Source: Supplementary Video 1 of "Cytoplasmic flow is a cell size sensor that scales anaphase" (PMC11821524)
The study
The authors film early zebrafish embryos, whose cells divide rapidly and get smaller at each cleavage, and ask how chromosome separation and nuclear envelope reformation in anaphase relate to cell size.

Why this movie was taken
To use mitochondria as tracers of cytoplasmic movement in one cell of a live four-cell-stage transgenic embryo expressing mitochondria-targeted GFP (control, no inhibitor). Left: Mito-GFP (grey) with arrows from particle image velocimetry (PIV), giving direction and size of local motion. Middle: same arrows over a colour map of speed. Right: same arrows over a colour map of vorticity (local rotation). No colour scale or scale bar is visible. Mitochondria are excluded from the spindle and chromosome region, which was masked from PIV; chromosomes are not labelled in these panels. Spinning disk imaging, 10 s per frame, 28 °C. The printed clock (min:s) runs 00:00 to 06:40; whether 00:00 is anaphase onset is not stated. The last frame is labelled as an average flow field for 100–200 s after anaphase onset, so its arrows and colours are not instantaneous.

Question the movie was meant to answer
Does the cytoplasm move as this cell divides, and if so where, when and in what pattern?

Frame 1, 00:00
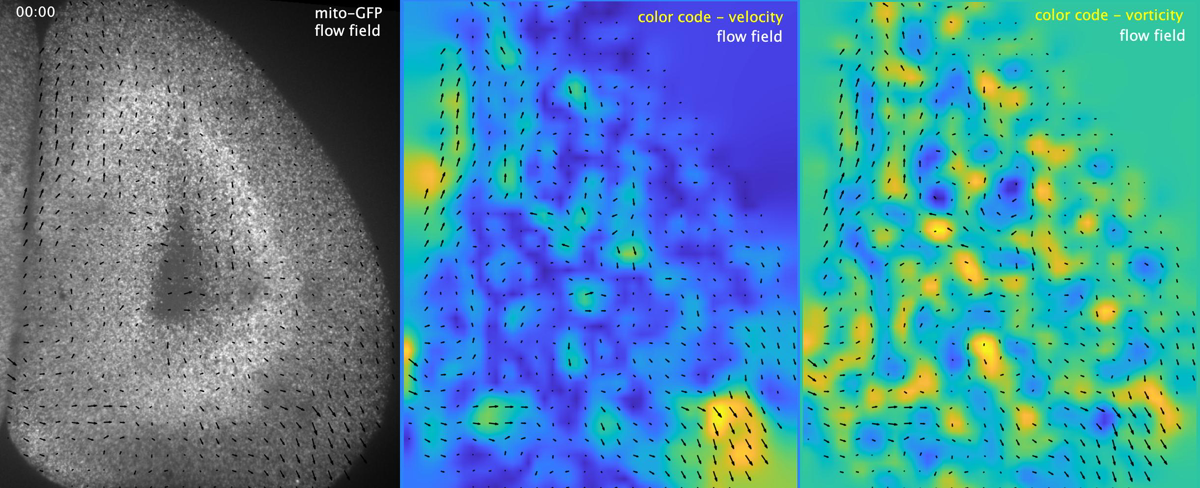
The cell is one of four large blastomeres of a zebrafish embryo, pressed against a neighbour along one straight side and free along its curved outer side. These embryos cleave rapidly with little or no growth between divisions, so the spindle must partition a very large volume of cytoplasm. In other large embryonic cells, astral microtubules with dynein, or a contracting actomyosin cortex, can move that cytoplasm and the organelles in it. The experiment asks whether bulk flow accompanies chromosome separation here, using mitochondria as tracers, although motors can also haul mitochondria along microtubules independently of the surrounding fluid.

The cell appears to be in mitosis: mitochondria are excluded from a pointed central region, the presumed spindle and chromosome zone, and are concentrated in a broad band around it. No furrow has formed, and the exact mitotic stage cannot be read without a chromosome label. The cytoplasm has no cell-wide flow yet. Around the spindle, motion is mostly slow and its direction changes over short distances, with small patches of opposite rotation that probably mix local jostling with tracking noise. Faster, aligned motion is confined to the neighbour contact and one outer corner, perhaps reflecting cortical movement or slight shifting of the cell.

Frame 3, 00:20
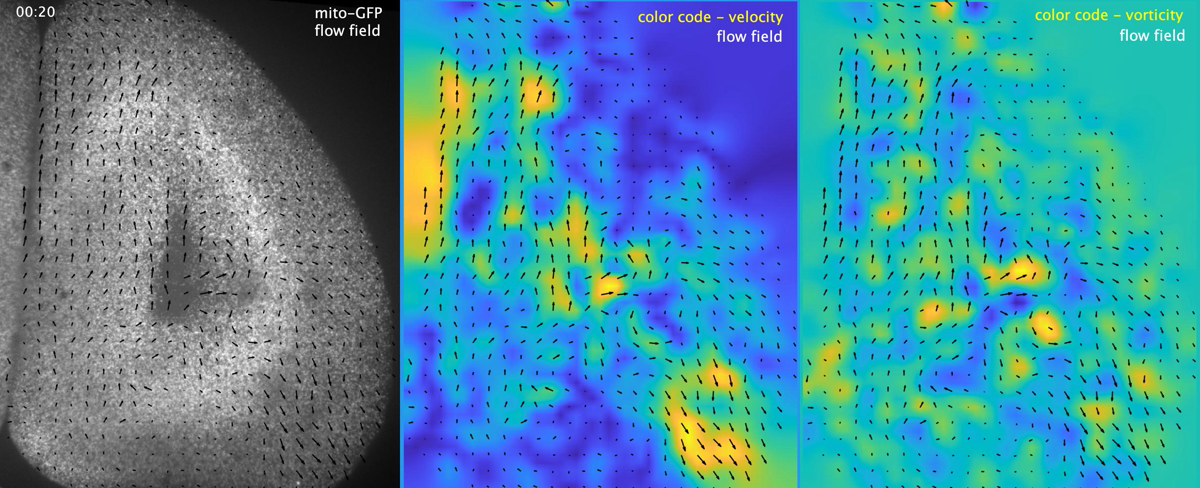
The cytoplasm moves coherently in two places while most of the interior only jostles. Mitochondria between the spindle region and the neighbour contact drift mostly along that contact in one direction, while those toward the opposite outer corner move outward. Both movements were already present at 00:00 and keep much the same speed over the 20 s, so they continue rather than begin, and they are more than tracking noise. What changes is reach: by 00:20 the contact drift extends further toward the spindle flank. The cell's outline bulges slightly at the outer corner but is fixed elsewhere along its free side, so local stretching of the cell or cortical movement is more likely than drift of the whole embryo. No paired, closed circulation has formed; rotation remains patchy.

The mitochondria-poor zone is nearly unchanged. The fast, rotating spots inside it are weak evidence for flow, because few mitochondria are there to track. The colour range also rescales between frames, so arrow alignment and length are better evidence than brightness. No furrow is visible, and anaphase cannot be confirmed.

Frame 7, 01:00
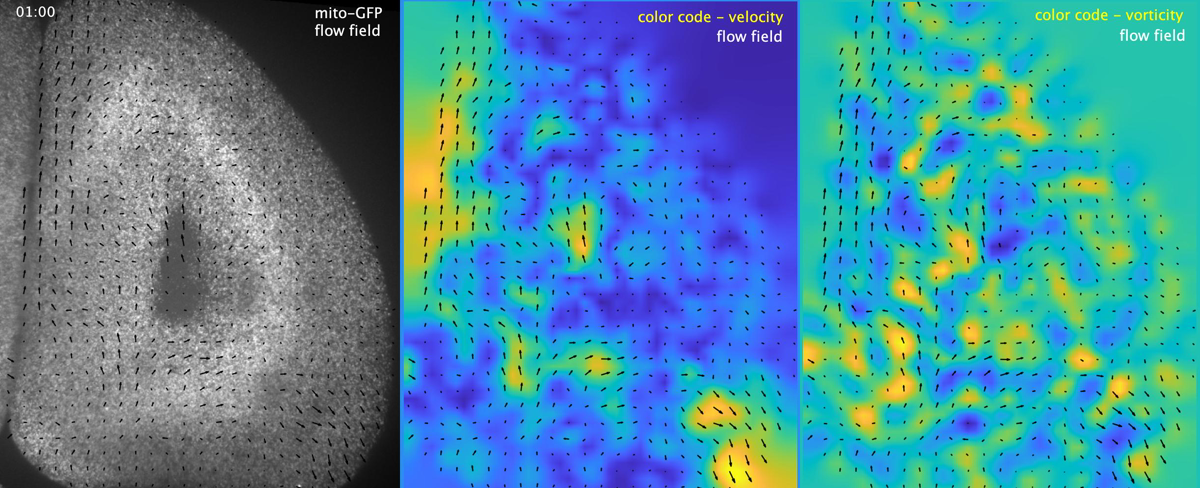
The cytoplasm shows no cell-wide flow yet. Motion around the spindle is mostly slow drift, with brief faster patches that shift or vanish within 10–20 s and rotation that stays small and scattered; the wider reach of the contact drift at 00:20 comes and goes.

Two edge movements persist: mitochondria beside the neighbour contact keep drifting the same way along it, and those at the opposite outer corner keep moving outward at a nearly steady speed. The cell surface at that corner moves outward with them while the rest of its free outline stays put, so the corner movement is a slow change of cell shape, probably from cortical relaxation or stretching, and not a rigid shift of the embryo. Mitochondria on the neighbour's side of the contact drift the same way as those inside this cell, so the contact drift is probably shared between the two cells.

The mitochondria-free zone keeps nearly the same size and position, and no furrow appears. The spindle is thus probably holding its place, with no sign yet that it drives cell-wide flow.

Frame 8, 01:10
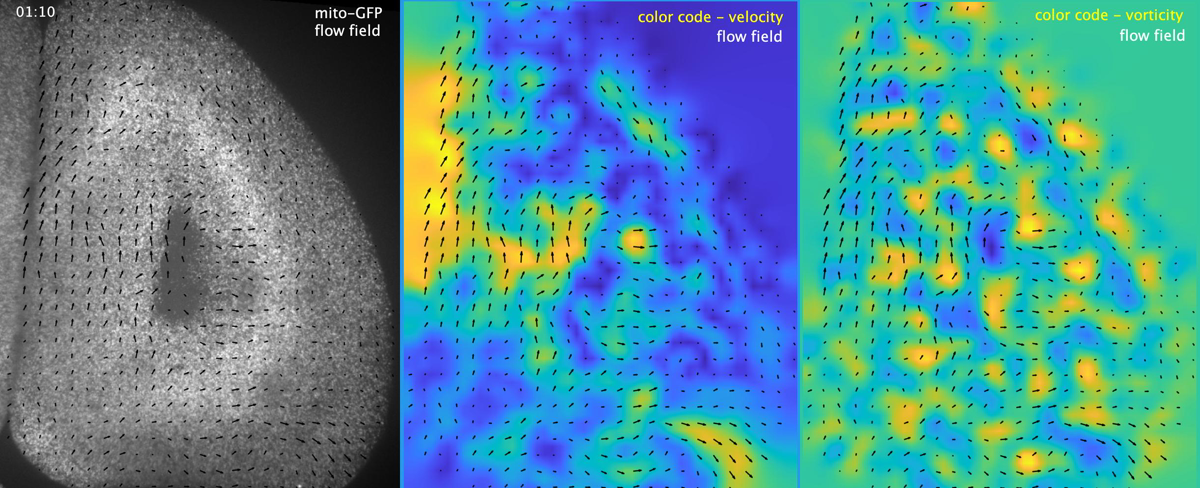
The cytoplasm on the neighbour-facing side of the spindle now moves more coherently. The drift along the contact, until now mostly an edge movement, reaches inward to the flank of the mitochondria-free zone, with arrows still pointing the same way. On the far side, a short streak of mitochondria along the inner edge of the outer cortex moves the opposite way, and the outer corner keeps moving outward.

Opposed motion on two sides cannot come from a rigid shift of the cell. It could reflect cortical movement dragging cytoplasm, slight rotation of the cell, or early pulling by astral microtubules; these frames cannot separate them. It is not a closed circulation: no return stream links the two sides, and vorticity remains a mosaic of small opposite patches. A similar alignment at 00:20 faded, so one 10 s step does not establish onset. The spindle zone is nearly unchanged and no furrow is visible, so anaphase remains unconfirmed.

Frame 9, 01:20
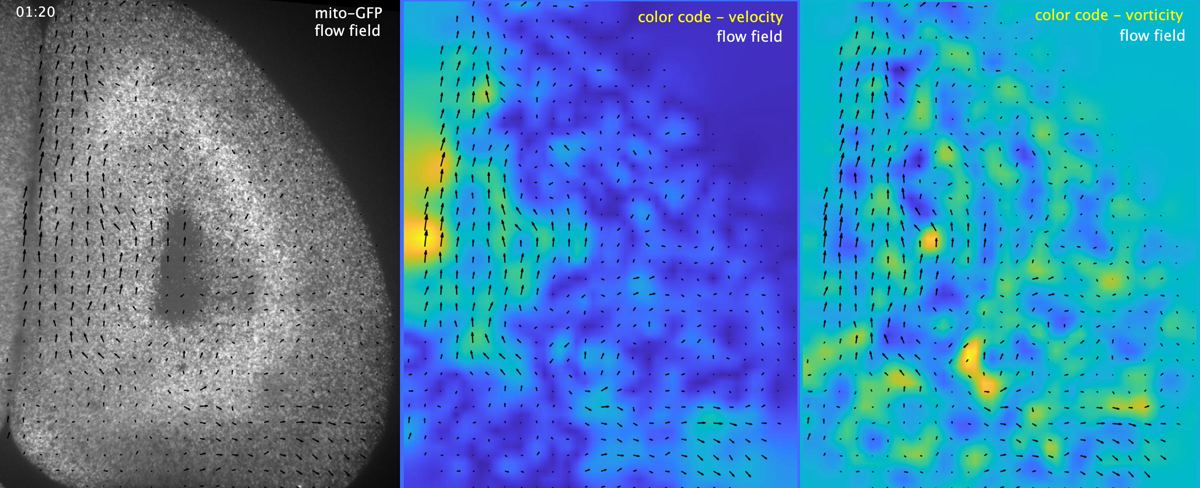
The cytoplasm between the neighbour contact and the spindle now moves as one sustained stream. Mitochondria across this strip keep drifting along the contact for a second 10 s step, and their directions agree better than at 01:10, so the stream is unlikely to be tracking noise. It is fastest at the contact and weakens toward the mitochondria-free zone. Mitochondria on the neighbour's side of the contact move the same way at nearly the same speed, so the two cells are sliding together there. That shared motion, peaking at the contact, best fits a moving contact cortex or neighbour dragging the cytoplasm beside it; pulling by this cell's own spindle asters would not explain the neighbour's part.

The far side is quiet again. The opposed streak along the outer cortex has gone, so the two-sided motion at 01:10 was partly transient; only the outer corner still moves outward. With no return stream and only patchy vorticity, this is one-sided shear, not circulation. The spindle zone is nearly unchanged and no furrow is visible, so nothing yet ties the stream to anaphase.

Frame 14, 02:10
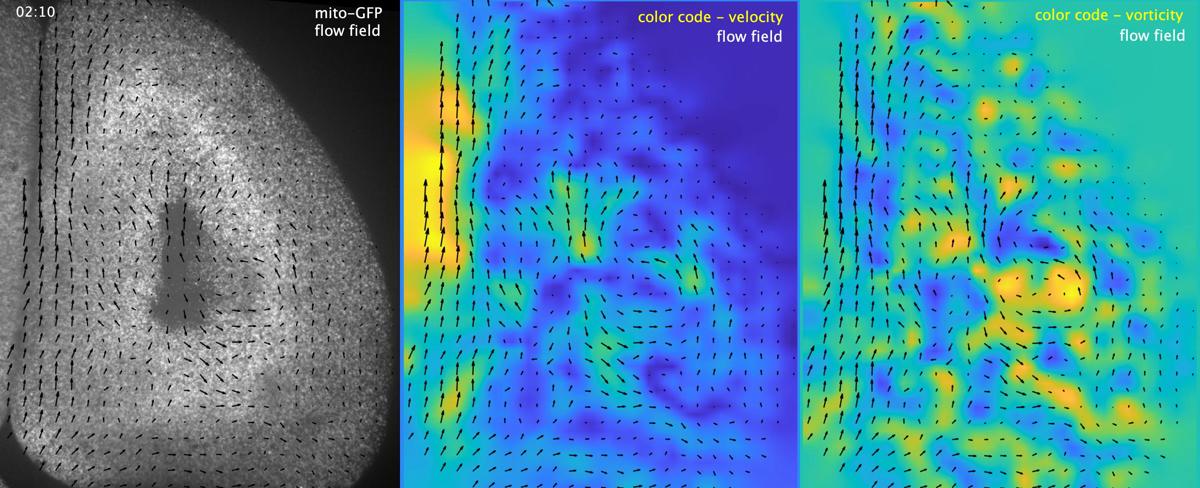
The cytoplasm around the spindle now moves apart along the spindle region's long axis, a second motion distinct from the stream at the neighbour contact. From 01:30, mitochondria off the narrow end of the mitochondria-free zone move away from it, and from 01:40 those off the opposite, broad end mostly head the other way, obliquely toward the outer side. Individual fast patches shift, but this divergence recurs through 02:10, which jostling or a rigid shift of the cell would not produce. Over the same time the zone itself lengthens by about 15%, mostly at the narrow end, which becomes blunter.

Probably the spindle is elongating and its asters are growing, pushing cytoplasm outward or hauling mitochondria along microtubules, as would happen around anaphase onset. Spindle movement through the focal plane could look similar, and arrows beside the masked zone are less reliable.

The contact stream strengthens and remains the fastest motion, with the neighbour's mitochondria moving along, so cortical or neighbour drag is still plausible there. Vorticity strengthens beside the spindle, but its patches keep rearranging, and no closed return stream or furrow is visible.

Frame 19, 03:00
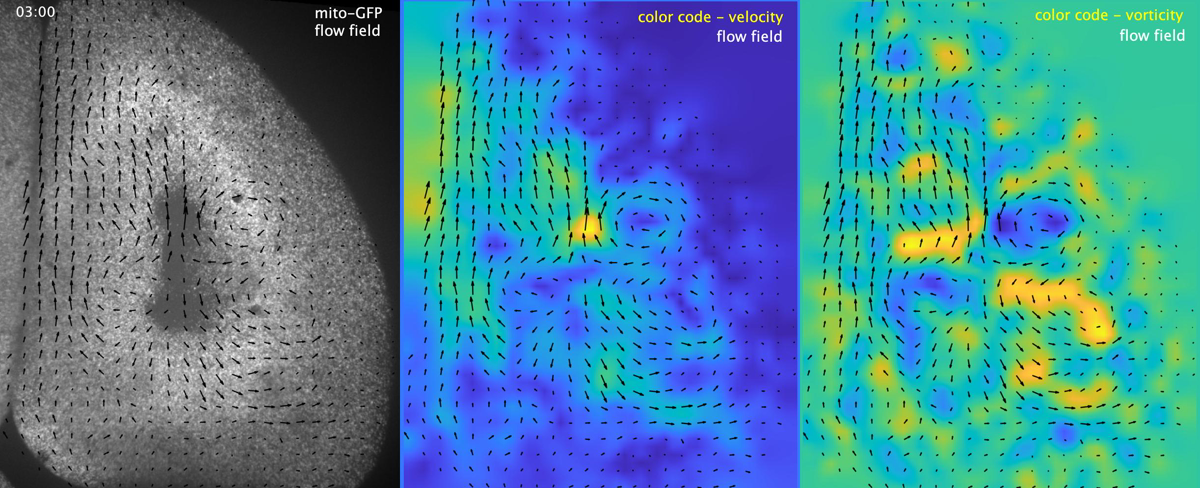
The cytoplasm now begins to circulate around the spindle. From 02:40, mitochondria stream faster off the narrow end of the mitochondria-free zone, while those near the opposite end keep moving away obliquely. On the outer-facing side, others now move inward toward the zone's middle, linking the two outward streams into a pair of loops whose opposite vorticity holds at 02:50 and 03:00. This is the return stream missing until now, and it favours bulk fluid flow over motor hauling of mitochondria alone: cytoplasm leaving along the axis is replaced at the equator.

The zone has lengthened by a further 12% or so since 02:10. Both ends have widened while the middle has kept its width, giving a dumbbell. Anaphase, with separating chromosome masses and growing asters, is therefore probable, though without a chromosome label it is inferred. Spindle elongation, aster pulling or cortical flow could each drive the circulation.

On the neighbour-facing side, vorticity is also paired, but no loop closes; the contact stream continues there, past its peak and no longer clearly dominant. No furrow is visible.

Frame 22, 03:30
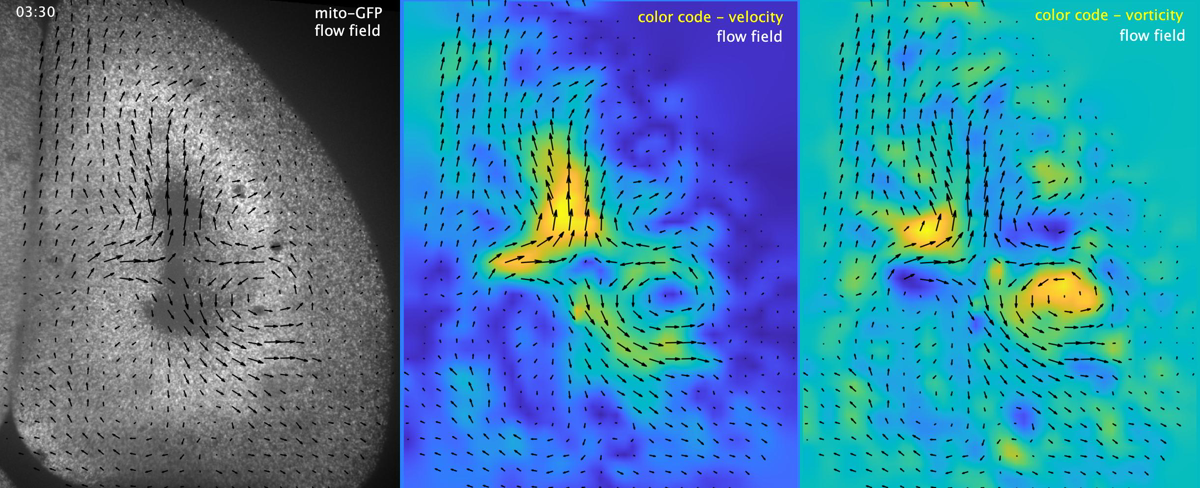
The cytoplasm now circulates on both sides of the spindle. Mitochondria converge on its equator from the neighbour-facing as well as the outer-facing side, then leave along the axis toward both ends, with little motion at the centre. Vorticity has consolidated into four alternating patches beside the spindle, a pattern that sharpens through 03:30. The circulation is uneven: the narrow end sends out the strongest axial stream, the other end's veers outward, and only the outer-facing loop near that end clearly closes.

The mitochondria-free zone has pinched into two lobes, strengthening the case for anaphase. Probably the growing, separating asters carry cytoplasm outward with them while more fills the widening gap between. Chromosome masses need not do the pushing: in this study's movie of a cell without DNA or spindle, similar equatorial inflow develops between two growing asters. Mitochondria ahead of the ends move away from them, opposite to simple dynein hauling toward the spindle poles; in frog egg extract, mitochondria and cytosol move outward together with the asters (PMC7759381). Flow is fastest near the axis and slow at the outer cortex, so cortical driving looks less likely. The contact stream has weakened further, and no furrow is visible.

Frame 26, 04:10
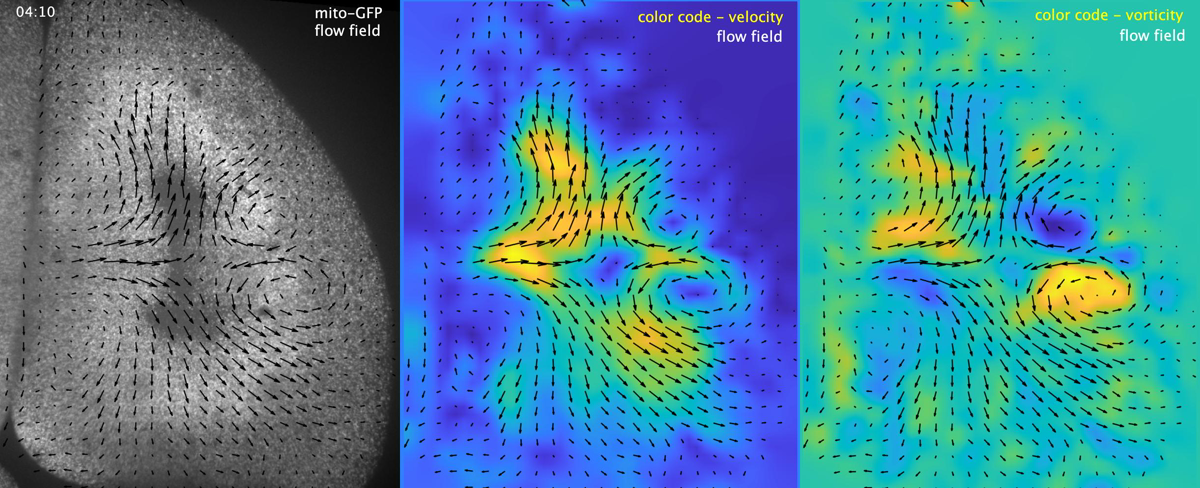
The cytoplasm now circulates in a sustained, near-quadrupolar pattern: inward at the spindle's equator, outward along its axis, with a slow point where the streams meet. On the outer-facing side, the second loop, next to the narrow end, has also closed by 03:50, so a counter-rotating pair flanks the equator, with mitochondria densest near the loop centres. On the neighbour-facing side, strong inflow splits toward both ends, but its return paths stay open. Past the broad end, the outflow spreads from an oblique jet into a wide fan, so motion reaches further into the cytoplasm.

The contact stream has nearly gone while circulation persists, so drag from that contact is not its main driver. Equatorial inflow is fast near the spindle and weak near the cell edges, again favouring an internal source, probably separating, growing asters. The mitochondria-free lobes remain joined by a narrow waist, with softer edges, consistent with later anaphase. No furrow is visible in this plane, although ingression above or below could contribute.

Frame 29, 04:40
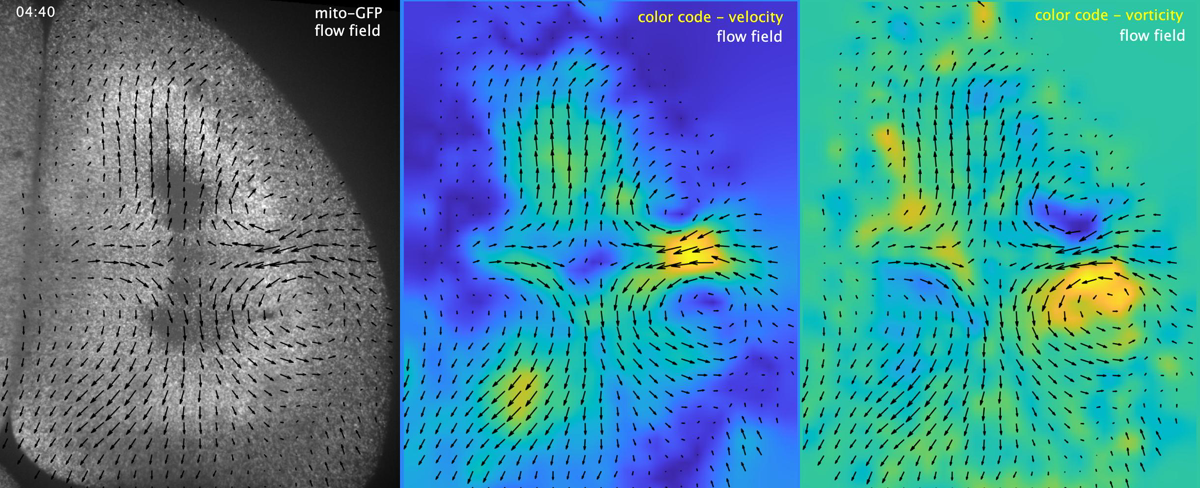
The cytoplasm keeps circulating, but the equatorial inflow now comes mainly from the outer-facing side. Until 04:20 that inflow is slow near the outer edge; by 04:30 mitochondria just inside this edge also move inward, and by 04:40 they feed the fastest stream, between the two counter-rotating loops. Inflow from the neighbour-facing side weakens. The narrow-end outflow broadens into parallel streams, peaks near 04:30, then appears to slow, while the broad-end jet gives way to a fan turning toward the neighbour-facing corner.

Drift of the cell cannot explain this: its outer outline at the equator stays fixed while mitochondria just inside it move inward, and cytoplasm at the narrow end's outer flank is almost still. The inflow reaching the outer edge weakens my earlier argument against cortical driving: equatorial contraction or ingression outside this plane could now assist separating asters.

The waist between the lobes breaks up as mitochondria enter it, leaving a separate mitochondria-poor patch at the equator with a faint line running from it along the incoming stream. This is probably the first sign of a boundary between the two asters. No furrow is visible.

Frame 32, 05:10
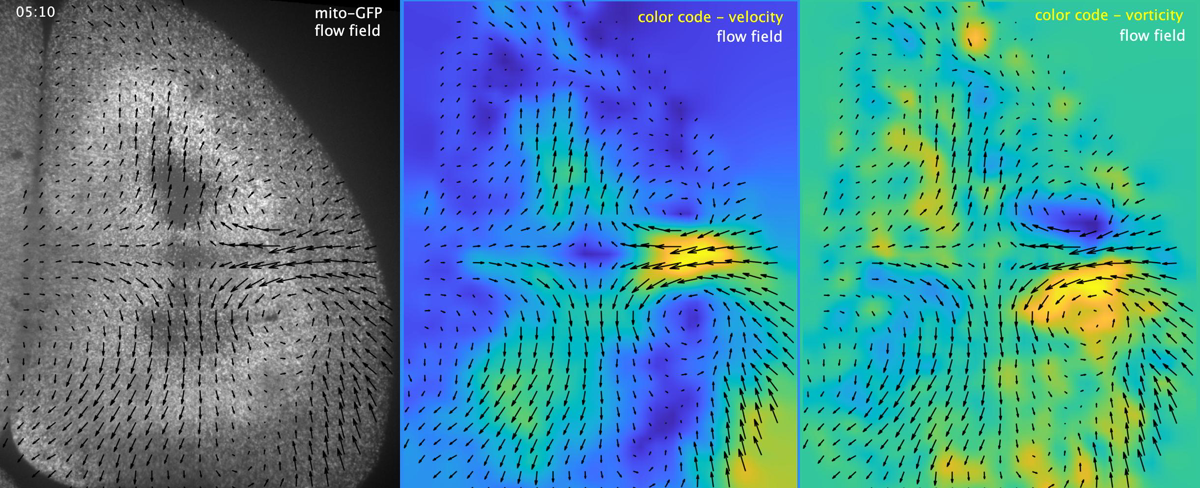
The cytoplasm now draws its equatorial inflow from the cell's outer edge, and that inflow is increasingly fed from the broad-end half. From 04:50, mitochondria along the outer edge of that half stream toward the equator; by 05:10 this current runs continuously from the outer corner into the fast inflow. The neighbouring loop becomes elongated, with a slow strip separating the edge current from the oppositely directed axial outflow. The inflow still slows and splits at the equator, but narrow-end outflow weakens and the neighbour-side inflow remains weak.

The mitochondria-free lobes still separate, but at less than half their earlier rate, while the outer inflow keeps rising, so displacement by separating chromosome masses alone is an unlikely driver. The outer corner, which had bulged outward since the start, has stopped and its contents turn back, so cortical contraction or cell-shape change there probably feeds the one-sided edge current. Whole-cell drift is unlikely, because the outline beside the inflow stays fixed.

A mitochondria-poor band now lies across the equator between the lobes and extends outward along the inflow, as expected where two asters meet. No clear furrow is visible in this plane.

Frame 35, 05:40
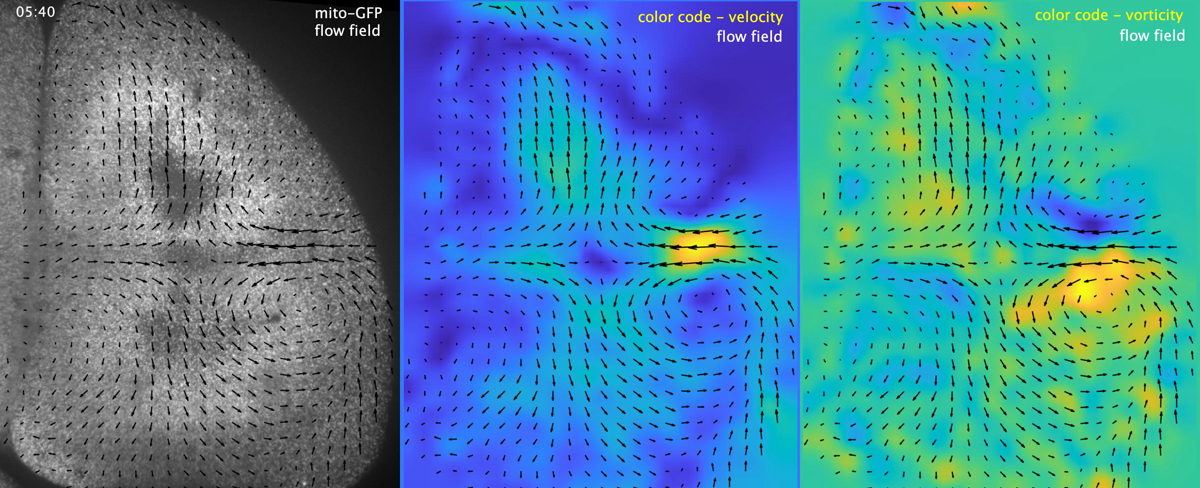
The cytoplasm's broad-end circulation closes into a compact loop again. At 05:10 the axial outflow there ran past a slow strip toward the neighbour-facing corner. By 05:30 mitochondria bend across that strip toward the outer side, turn back along the edge and rejoin the equatorial inflow, and this path holds at 05:40. The edge current from the outer corner and the inflow it feeds slow by roughly a third but do not stop, as the bulged corner begins to draw in. That timing is compatible with cortical or shape change at the corner boosting the current.

Inflow from the neighbour-facing side stays weak and steady, and the streams still meet at a slow point before splitting toward both ends. The cell's outline at the equator remains fixed, so the rebalancing is internal to the cytoplasm. The strongest inflow remains on the outer-facing side, peaking between edge and spindle, which is compatible with asters drawing in fluid or a contraction outside this plane.

The mitochondria-free lobes creep apart slowly. The mitochondria-poor band between them darkens and its neighbour-facing part becomes visible, while no furrow appears, so circulation accompanies the clearing of the boundary between the asters.

